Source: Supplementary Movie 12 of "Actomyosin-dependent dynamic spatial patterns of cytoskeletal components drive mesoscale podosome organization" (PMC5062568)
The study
The authors film podosomes, small actin-rich adhesive structures grouped in clusters at the underside of human monocyte-derived dendritic cells. They measure how podosome components move using time-window image correlation (twSTICS), which turns short stretches of a movie into maps of flow vectors.

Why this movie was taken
It examines podosome clusters on a patterned surface, glass scratched with abrasive paper. Cells express LifeAct-GFP (labels F-actin, shown in grey). Nocodazole (10 µM, disrupts microtubules) was added to dissolve podosomes, then washed out; a printed label marks the washout. Two cells are shown one after the other ("Cell 01", "Cell 02"). Right: confocal LifeAct-GFP, moving average of 10 frames. Left (the caption says bottom): vector map; arrows give flow direction, size and colour give speed, scale 0.00 (blue) to 0.50 µm/min (red); white arrows are not explained. Frames were taken every 15 s at 37°C; clock in minutes, which may restart for the second cell. Scale bar 10 µm.

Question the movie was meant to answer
Does a scratched surface affect where, when and how podosomes and their clusters form after nocodazole washout, and how does the actin signal move meanwhile?

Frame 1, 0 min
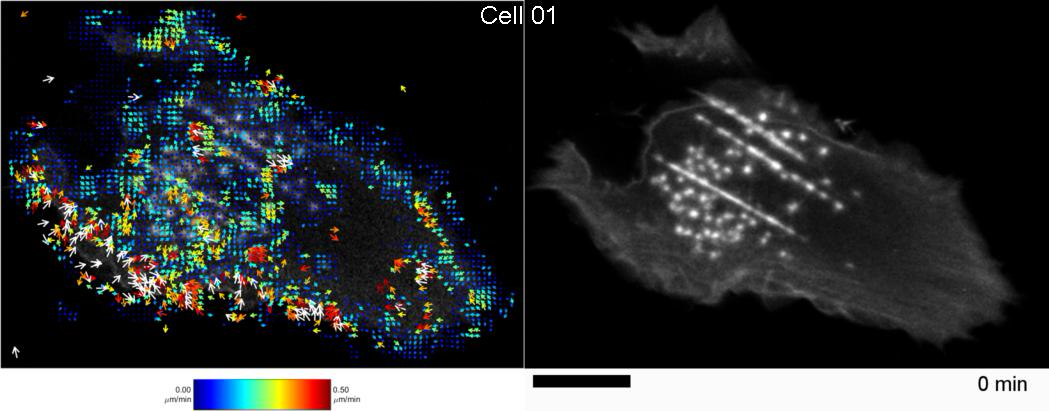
This dendritic cell has a well-developed podosome cluster, partly organised along what are probably scratches in the glass. Each bright LifeAct spot is a podosome core, a column of branched F-actin. In other work, such cores are built by WASP and Arp2/3, surrounded by an integrin-rich adhesive ring and linked to neighbours by radiating actin filaments, and they align on scratches made in coverslips (PMC6113363). Cores turn over within minutes, so a cluster persists only if new ones keep forming.

Here dozens of discrete cores occupy one side of the cell, while at least three straight, nearly parallel F-actin lines, beaded in places, cross the cluster. The lines probably represent podosomes packed along grooves, although the grooves themselves are not visible. The rest of the cell has diffuse actin and fine fibres, with almost no podosomes.

Actin moves slowly along much of the lines, with faster patches elsewhere in the cluster. The fastest flow is at one long cell margin, where many arrows point inward, consistent with retrograde flow or edge retraction.

No drug label is shown, so this is probably the untreated baseline. In other cells, microtubule loss releases GEF-H1, which activates RhoA and contractility (PMC7399486). Drug treatment and washout can therefore test whether podosomes return first, and preferentially, along the scratches.

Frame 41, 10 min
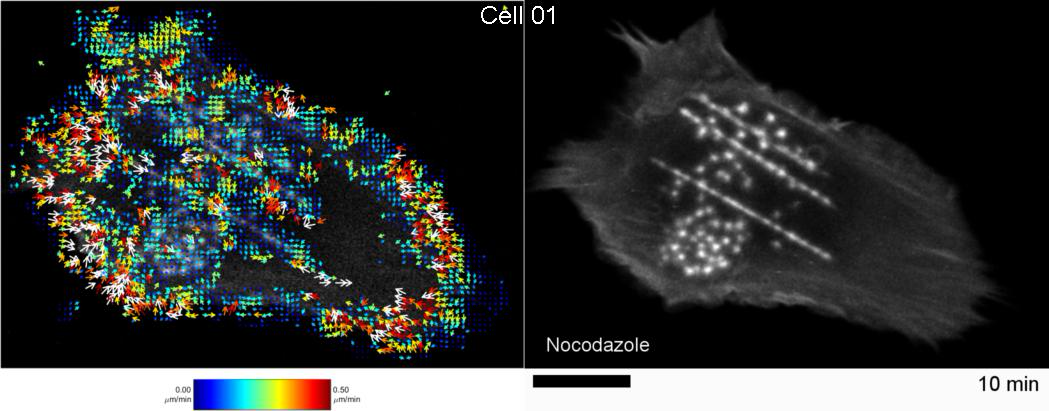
The cell rearranges its podosomes while its edge spreads. The Nocodazole label first appears at about 8 min, so most of this interval is baseline.

Free podosomes, initially scattered, end in two groups: one among the upper lines, the other packed into a rounded cluster near the cell margin. Local assembly and disassembly, perhaps with pulling between neighbours, could produce this. The lines keep nearly the same position and angle but become more clearly beaded. The lowest gains about 5 µm at the end facing the broad lamella by 8 min, then loses about 2 µm there by 10 min. This supports rows of podosomes guided by fixed scratches, whose ends can grow and shrink along the same axis.

Actin-rich lamella fills the concave margin beside the cluster, mostly before the label. By 10 min, fast flow surrounds much of the periphery, often pointing inward, and edge fibres look clearer. Rising contractility is possible, but spreading began before the drug. About two minutes after the label, the podosome clusters have not dissolved; the shortening row end may be an early drug effect or ordinary turnover.

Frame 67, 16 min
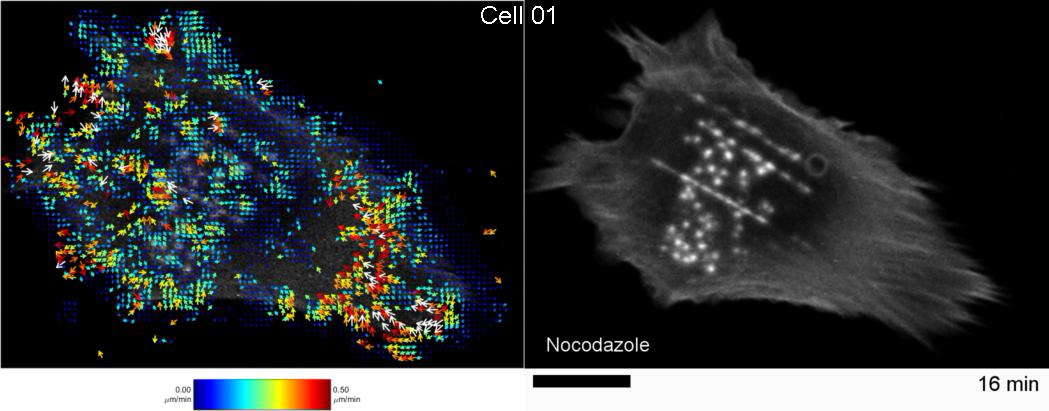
About eight minutes into nocodazole, the cell is losing podosomes while its lamella becomes fibrous and contractile. The rounded cluster loosens and drops many cores, and the lines erode unevenly: the lowest shortens by roughly 7 µm from the end facing the broad lamella, while its opposite end barely moves. Free cores between the lines persist better, so the scratches do not obviously protect podosomes from dissolving.

Stress-fibre-like bundles meanwhile spread through the lamella, its edge turns spiky, and actin fills in the dark podosome-free zone from outside. Fast flow, earlier at the far margin, now forms a band further inward pointing toward the podosomes, while the outer edge is slow. On the opposite side, the margin bows inward between anchored points. Together this fits RhoA–myosin activation after microtubule loss, making the contractile explanation stronger than at 10 min, though myosin is not imaged.

A hollow actin ring near one line's end, faintly visible since just before the drug label, becomes clear by 12 min and persists. It is possibly actin around a vesicle, and its early start means it need not be a drug effect.

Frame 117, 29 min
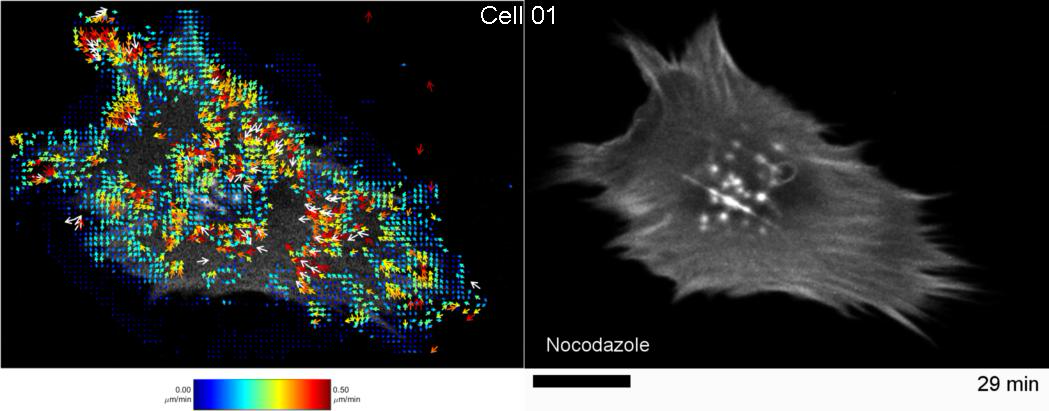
The dendritic cell's podosome domain collapses inward, but even about 20 min into nocodazole dissolution is incomplete. The two groups merge into one compact cluster by 20–22 min, then shrink to roughly 20 cores around the lowest row. Loss is not smooth: cores look denser at 27 min than at 24, perhaps a brief assembly burst or focus drift.

The upper rows break up, whereas the lowest keeps its position and angle, now losing about 3–4 µm from the end away from the broad lamella. My 16 min remark that free cores persist better now looks too general: this row outlasts many of them. By contrast, the actin ring moves about 3 µm toward the cluster, so it is probably carried by the cortex while the row is held by the substrate.

Fibrous actin fills the cleared zone, and the long margin turns spiky. Fast inward flow, fluctuating in strength, reaches nearer the cluster and now includes that margin. This fits spreading contractility, which could both gather podosomes and shrink their domain.

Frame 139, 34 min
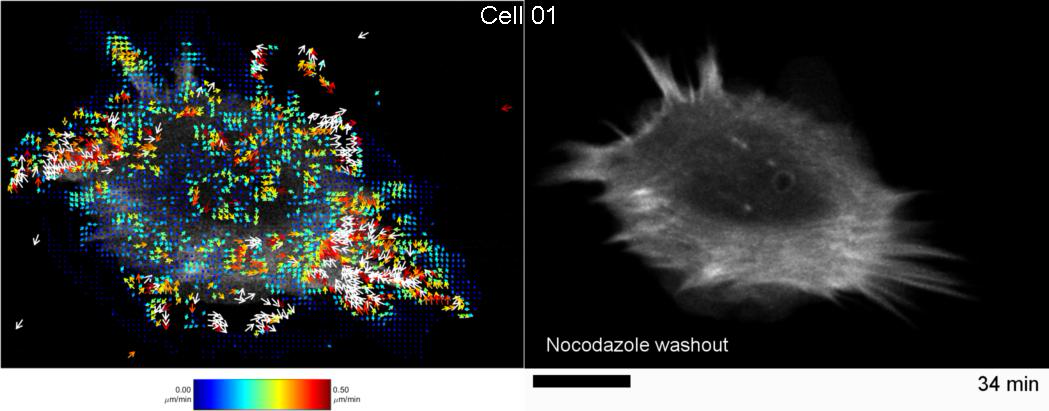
The cell completes podosome dissolution just before washout. From roughly 20 cores at 29 min, the compact cluster drops to a few faint spots by 31 min, and the lowest row fades with it, its last fragment going by 32 min. The scratch at most delayed loss there, so the row's earlier persistence was not lasting protection.

Contraction continues: the upper corner shrinks to two spikes during fast inward flow at 31 min, and peripheral actin becomes dense bundles, with bright patches near one margin that are probably adhesion-anchored fibre ends. The centre becomes an actin-poor zone, while the ring stays and dims.

The washout label appears by 32 min. Three spots lying within about 0.6 µm of the former middle row's axis brighten from about 31 min, peak at 33 and fade by 35. Because they start before the label, they are more likely residual core turnover on a scratch than recovery. The first clear washout response is probably spreading: by 34 min faint thin lamellae extend beyond two margins, their dimness partly due to frame averaging. This could reflect Rac-driven protrusion as microtubules regrow, although neither is imaged. Strong inward flow persists in the retracting extensions, so contractility has not uniformly relaxed.

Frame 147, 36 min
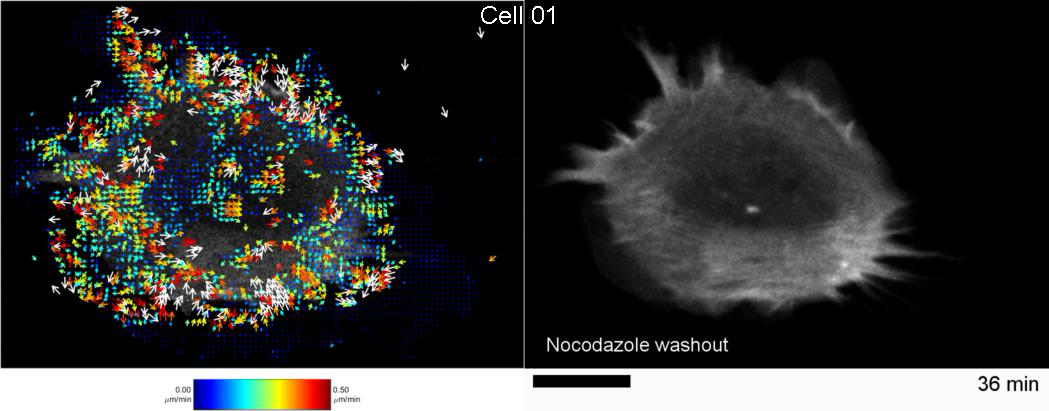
The dendritic cell now shifts from contraction to spreading, about four minutes after washout, before its podosome cluster returns. Thin lamellae widen along the upper and lower margins, and a new one fills in between the spikes on the side facing the left-hand extension, so the outline becomes rounder. The opposite spiky corner shortens, its fast inward flow weakens, and the bright fibre-end patches fade into smoother actin. Microtubule regrowth recapturing GEF-H1 and lowering RhoA–myosin activity would explain this, though none is imaged. The contractility that remained at 34 min thus seems to be easing.

Fast flow now rims much of the periphery, and a bright actin arc forms inside the upper lamella, probably a ruffle or retrograde-flowing actin.

In the actin-poor centre, one spot brightens steadily from about 34 min while the aligned upper spots fade. It lies within about 0.5 µm of the lost lowest row's axis, beside where that row's last fragment faded, so it could be a podosome core rebuilding on the same scratch, although one spot is weak evidence. The actin ring fades but leaves a small dark round hole, supporting a vesicle or vacuole that has lost its actin coat.

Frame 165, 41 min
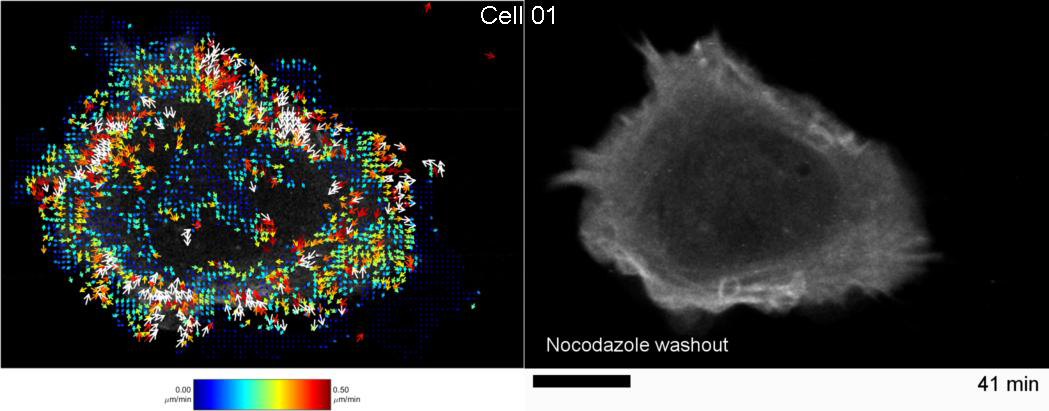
The dendritic cell now spreads by ruffling, but about nine minutes after washout it holds no lasting podosomes. The bright central spot at 36 min is joined by a second about 4 µm away, with a fainter spot between them. All three lie within about 0.5 µm of the lost lowest row's axis. The first fades by about 40 min and the second by 41. These were probably short-lived podosome-like cores: their alignment suggests the scratch already favours assembly, but they did not persist or spread into a row.

The fibrous lamella becomes smoother, its bundles persisting longest as fine arcs near the lower margin, while the actin-poor centre expands toward that margin and the right-hand spikes shorten. Folded, bright actin replaces them along the upper and lower edges, ending with a small loop that may be a macropinocytic cup. Fast inward flow becomes concentrated in this rim, above a mostly slow interior. This fits a shift from RhoA–myosin contraction toward Rac–Arp2/3-driven protrusion with retrograde flow, though neither pathway is imaged. Actin is thus assembling mainly at the edge, before a podosome cluster returns.

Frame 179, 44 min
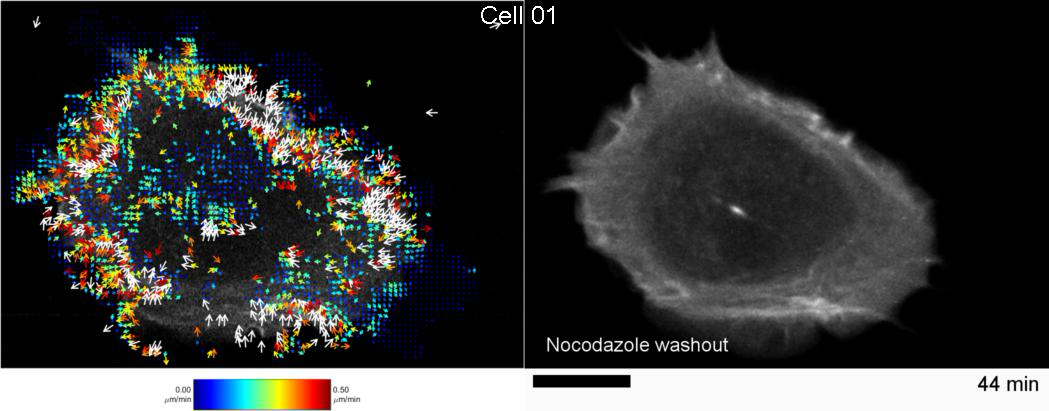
The dendritic cell starts assembling podosomes again on the lost row's axis, about 11 minutes after washout. In the actin-poor centre, a faint spot with a thin straight streak appears at 43 min, within about 0.5 µm of the lowest row's former axis. By 44 min it has brightened into an elongated F-actin focus about 2 µm long, with a fainter trail along the same axis. A lone podosome core would look round, so this shape suggests Arp2/3-driven cores nucleating close together along a scratch, whose curvature or trapped adhesions might favour assembly. It adds to the aligned spots of 36–41 min as support for scratch guidance, but those faded, so this focus still has to persist and grow. Fast vectors beside it may report new assembly rather than transport.

The edge keeps spreading: the loop and folds flatten, and a thin lamella advances along the lower margin after 42 min. Behind it, actin condenses into a straight band with fast inward flow at its outer side, consistent with retrograde flow feeding transverse arcs.

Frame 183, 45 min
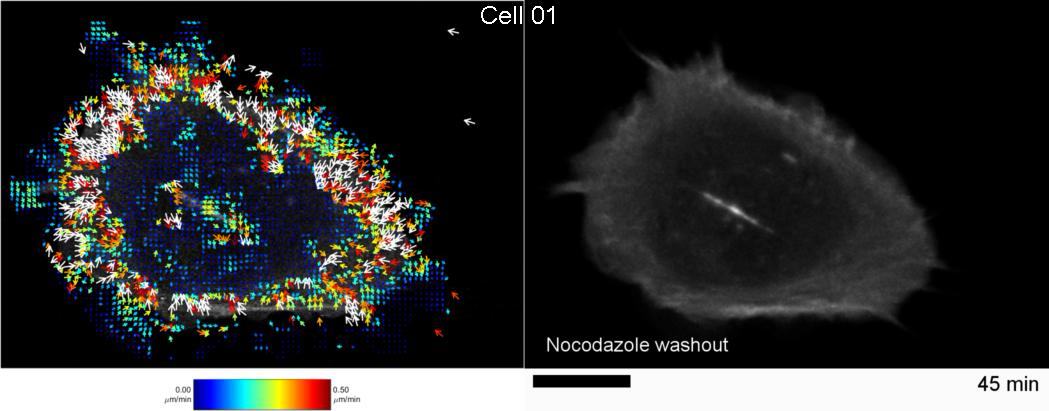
The dendritic cell is now rebuilding podosomes in a row, about 13 minutes after washout. The elongated focus brightens and extends at both ends, from about 2 µm at 44 min to about 6 µm within a minute, and then appears as a straight, beaded F-actin line about 8 µm long. A second short focus appears several micrometres away, roughly parallel to it, with a few faint round spots below the line. The focus has thus persisted and grown, strengthening the case that a scratch guides core assembly, probably by favouring integrin adhesion and Arp2/3 nucleation along its edges. An actin bundle remains possible, but the beading favours packed cores.

This lengthening, several micrometres per minute, far exceeds the 0.5 µm/min flow scale, favouring new cores over transport. The last step probably hides a short recording gap, so only the earlier growth gives a rate. Slow-to-moderate, mixed-direction vectors along the line fit local assembly better than one-way transport.

The rim keeps its fast inward flow, while the lower lamella largely withdraws toward a straight actin band. The dimmer periphery mainly reflects a change in display contrast at the same step.

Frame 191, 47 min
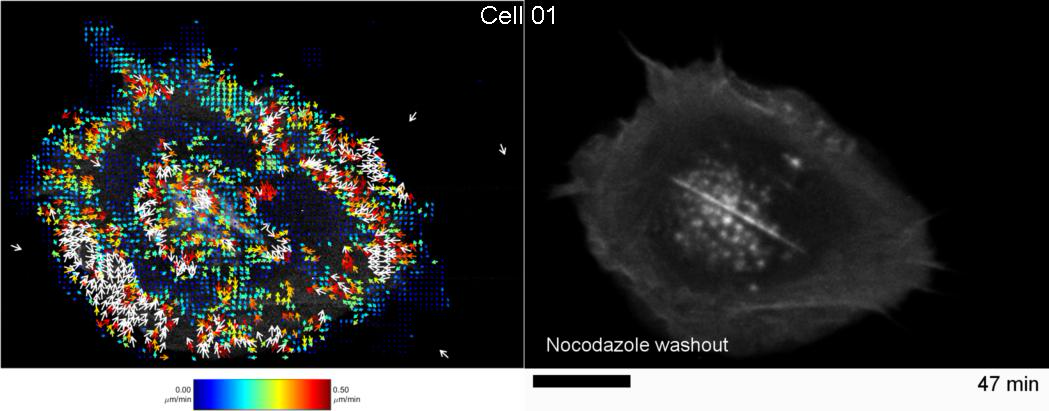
The dendritic cell now rebuilds a whole podosome cluster around the scratch-like row, about 15 minutes after washout. The row gains 3–4 µm at each end, reaching about 15 µm. Round cores appear first just below it, then on both sides, rising from a few to roughly 50. This order strongly supports scratch-guided initiation, after which cores form on unscratched glass too, perhaps through actomyosin links or shared integrin and Arp2/3 activation. The scratch is not the only limit: the cluster sits off-centre and the row's far end stays bare, while the second focus brightens without forming a line or cluster.

The row outgrows the 0.5 µm/min flow scale, favouring serial nucleation over transport. Fast vectors ringing the cluster probably mark new cores at its expanding border. The row now looks smoother, weakening my beading argument against an actin bundle.

The lower lamella re-advances beyond the straight actin band, and fast inward flow strengthens at the adjoining left margin while easing at the upper left, so spreading and podosome assembly now run together.

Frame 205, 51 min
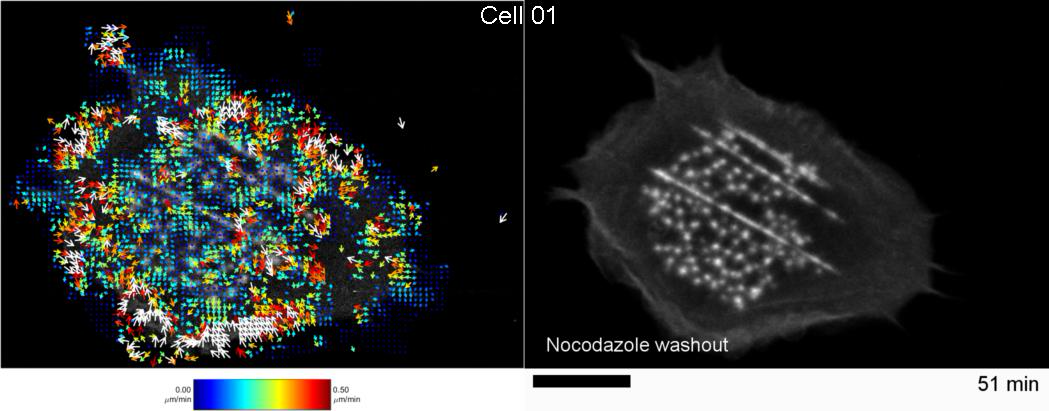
The dendritic cell has moved from starting a podosome cluster to filling and patterning it, about 19 minutes after washout. The main row lengthens from about 15 to 21 µm, more at the end that was bare. At least two parallel rows assemble from scattered spots near the second focus, which, contrary to my 47 min note, does join rows and a cluster. These rows recreate the pre-drug arrangement and reach beyond the free cores, so fixed scratches probably guide where podosomes form. Their beading again favours packed cores. Here, though, free cores appear alongside the rows, so scratches are not always first.

Free cores rise to roughly 100 and become sharper and more evenly spaced, perhaps as actomyosin links mature. Fast flow moves outward with the cluster border while the interior slows, consistent with an assembly front leaving a steadier lattice.

The lower-left lamella meanwhile withdraws about 2 µm into a bright, concave rim. Spreading has thus locally reversed, while inward flow persists along the lower margin.

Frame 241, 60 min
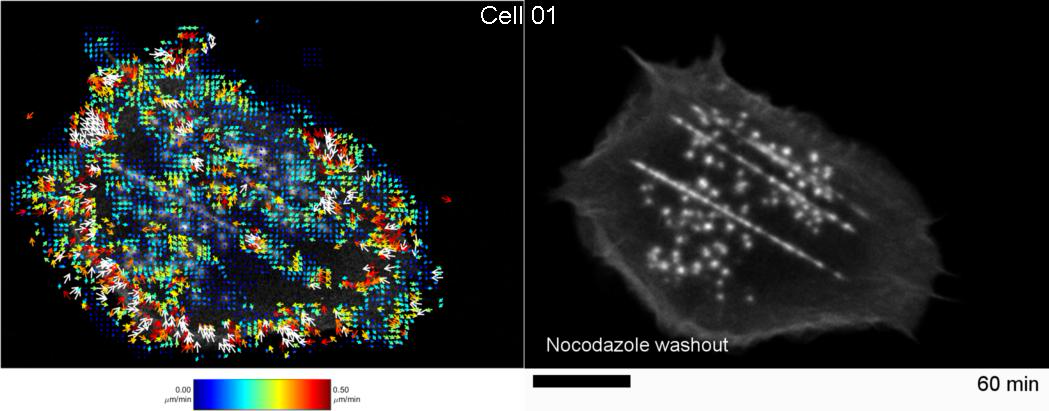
The dendritic cell now remodels its rebuilt cluster: free podosomes are lost faster than they are replaced, while the rows are maintained and extended. Beside the right-hand part of the main row, cores disappear by 54 min. The group below it then thins unevenly toward the lower-left margin, while cores increase among the upper rows. The lattice I called steadier at 51 min was therefore only transient.

The main row itself loses a segment of about 4 µm at 52 min, then refills it on the same axis by 58 min and ends about 3 µm longer and clearly beaded. The middle row lengthens too, though the uppermost becomes fainter. Rows thus turn over, and local reassembly along a fixed line is strong evidence for a scratch acting as a template, probably by favouring adhesion and actin nucleation there; an intact contractile bundle fits poorly.

Flow inside the cluster stays mostly slow, with short-lived fast patches, as expected from turnover in place. Fast inward flow spreads along the right margin at 54–58 min, then eases, so edge actin dynamics remain largely separate from the rows.

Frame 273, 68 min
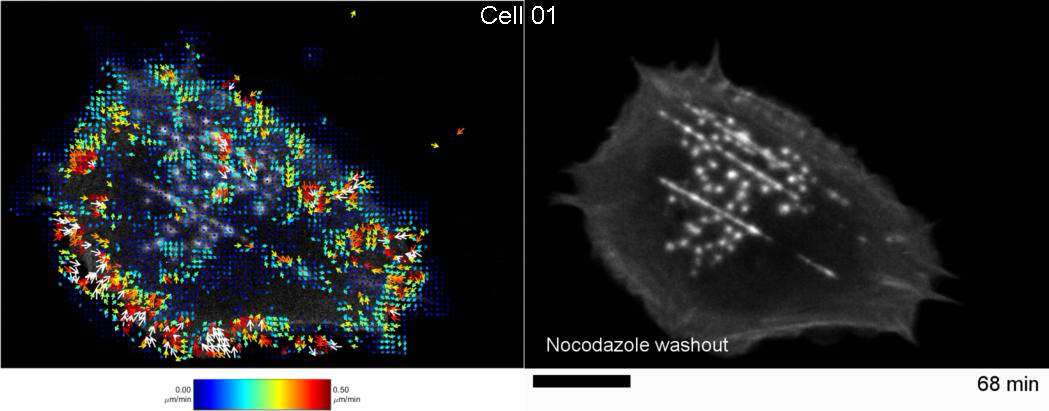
The dendritic cell draws its podosomes into a more compact domain, assembling rows further and then breaking them up within minutes. Between 60 and 65 min, the upper rows extend about 2–3 µm toward the right-hand corner, but by 68 min that extension is reduced to isolated faint spots. The main row keeps its far end until 65 min, then loses 3–4 µm there and opens a gap on the other side. Its distant fragment stays on the original axis, so cores were probably disassembled in place while the scratch fixed their position. My 60 min claim that rows are maintained held only briefly: scratches guide location more clearly than lifetime.

Free cores disappear near the lower-left margin and become denser between the rows, probably by selective turnover. Interior flow is mostly slow by 68 min. Meanwhile, the upper-right margin retracts after fast inward flow at 64–66 min, and the right corner becomes spiky and fibrous, suggesting local contraction, though myosin is not imaged.

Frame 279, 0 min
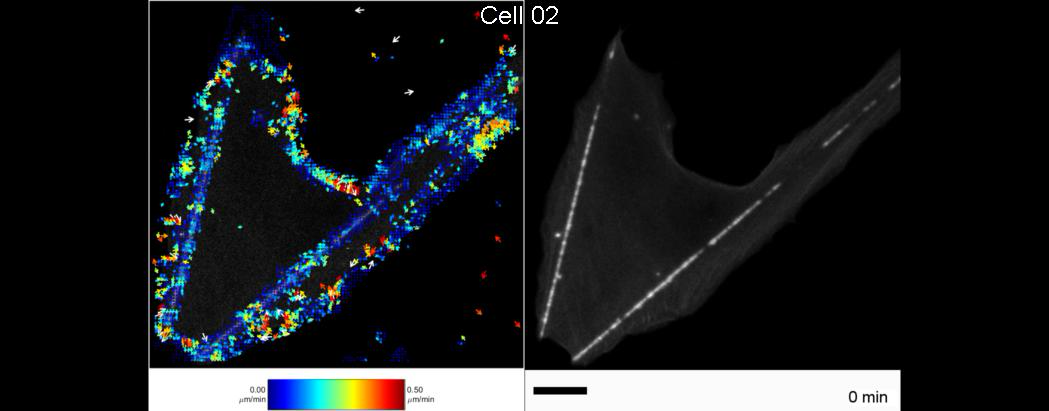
The movie now switches to a second dendritic cell with its own clock, so this is a fresh starting state, not a change in the first cell. No drug label is shown, so it is probably untreated.

This cell holds nearly all its podosomes in two long, beaded F-actin rows, about 45 and 50 µm, with further segments on the same axes and only a few isolated spots elsewhere. The first cell combined rows with many free cores, so here the scratches, if that is what the rows mark, dominate podosome placement far more. The rows meet at an angle of roughly 35° instead of running parallel, as randomly abraded glass would allow.

The cell's body follows them too: its arms extend along the rows, while the margin between bows inward, probably a tensed edge spanning two adhesive tracks. Actin is mostly slow along the rows and faster in patches at the margin, including that concave edge, consistent with podosomes anchored in place.

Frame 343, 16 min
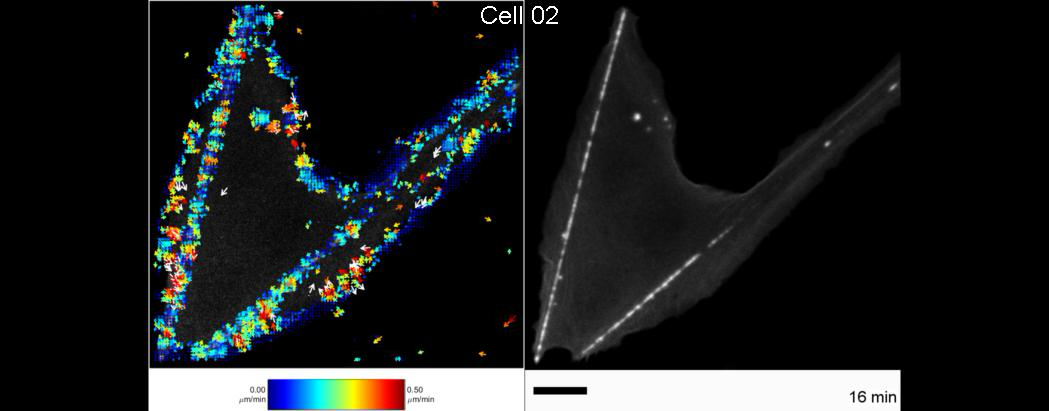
The second dendritic cell shifts podosome assembly from one row to the other. The left row grows from about 45 to 67 µm while the right row shrinks from about 50 to 36 µm, and most podosomes in the right arm are lost. Because one row grows, global dissolution is unlikely. The combined length stays near 100 µm and the rows' summed LifeAct signal stays within about 10% of its start, so a limited pool of podosome components may be shared, though that is a guess.

At the upper tip, a short segment lies beyond a gap of about 11 µm, which closes on the same axis between about 8 and 14 min, at up to 2 µm/min. The row's lower end also extends by about 4 µm. Both are much faster, or reach further, than flow at the 0.5 µm/min scale would readily explain, favouring new cores nucleating along the scratch over transport. The tip advances about 4 µm with it, while the right arm narrows.

Flow along both rows becomes patchily faster, so my note of slow actin there was true only initially; fixed axes suggest turnover in place. A few free cores also brighten near the concave edge, so assembly off the rows remains possible.

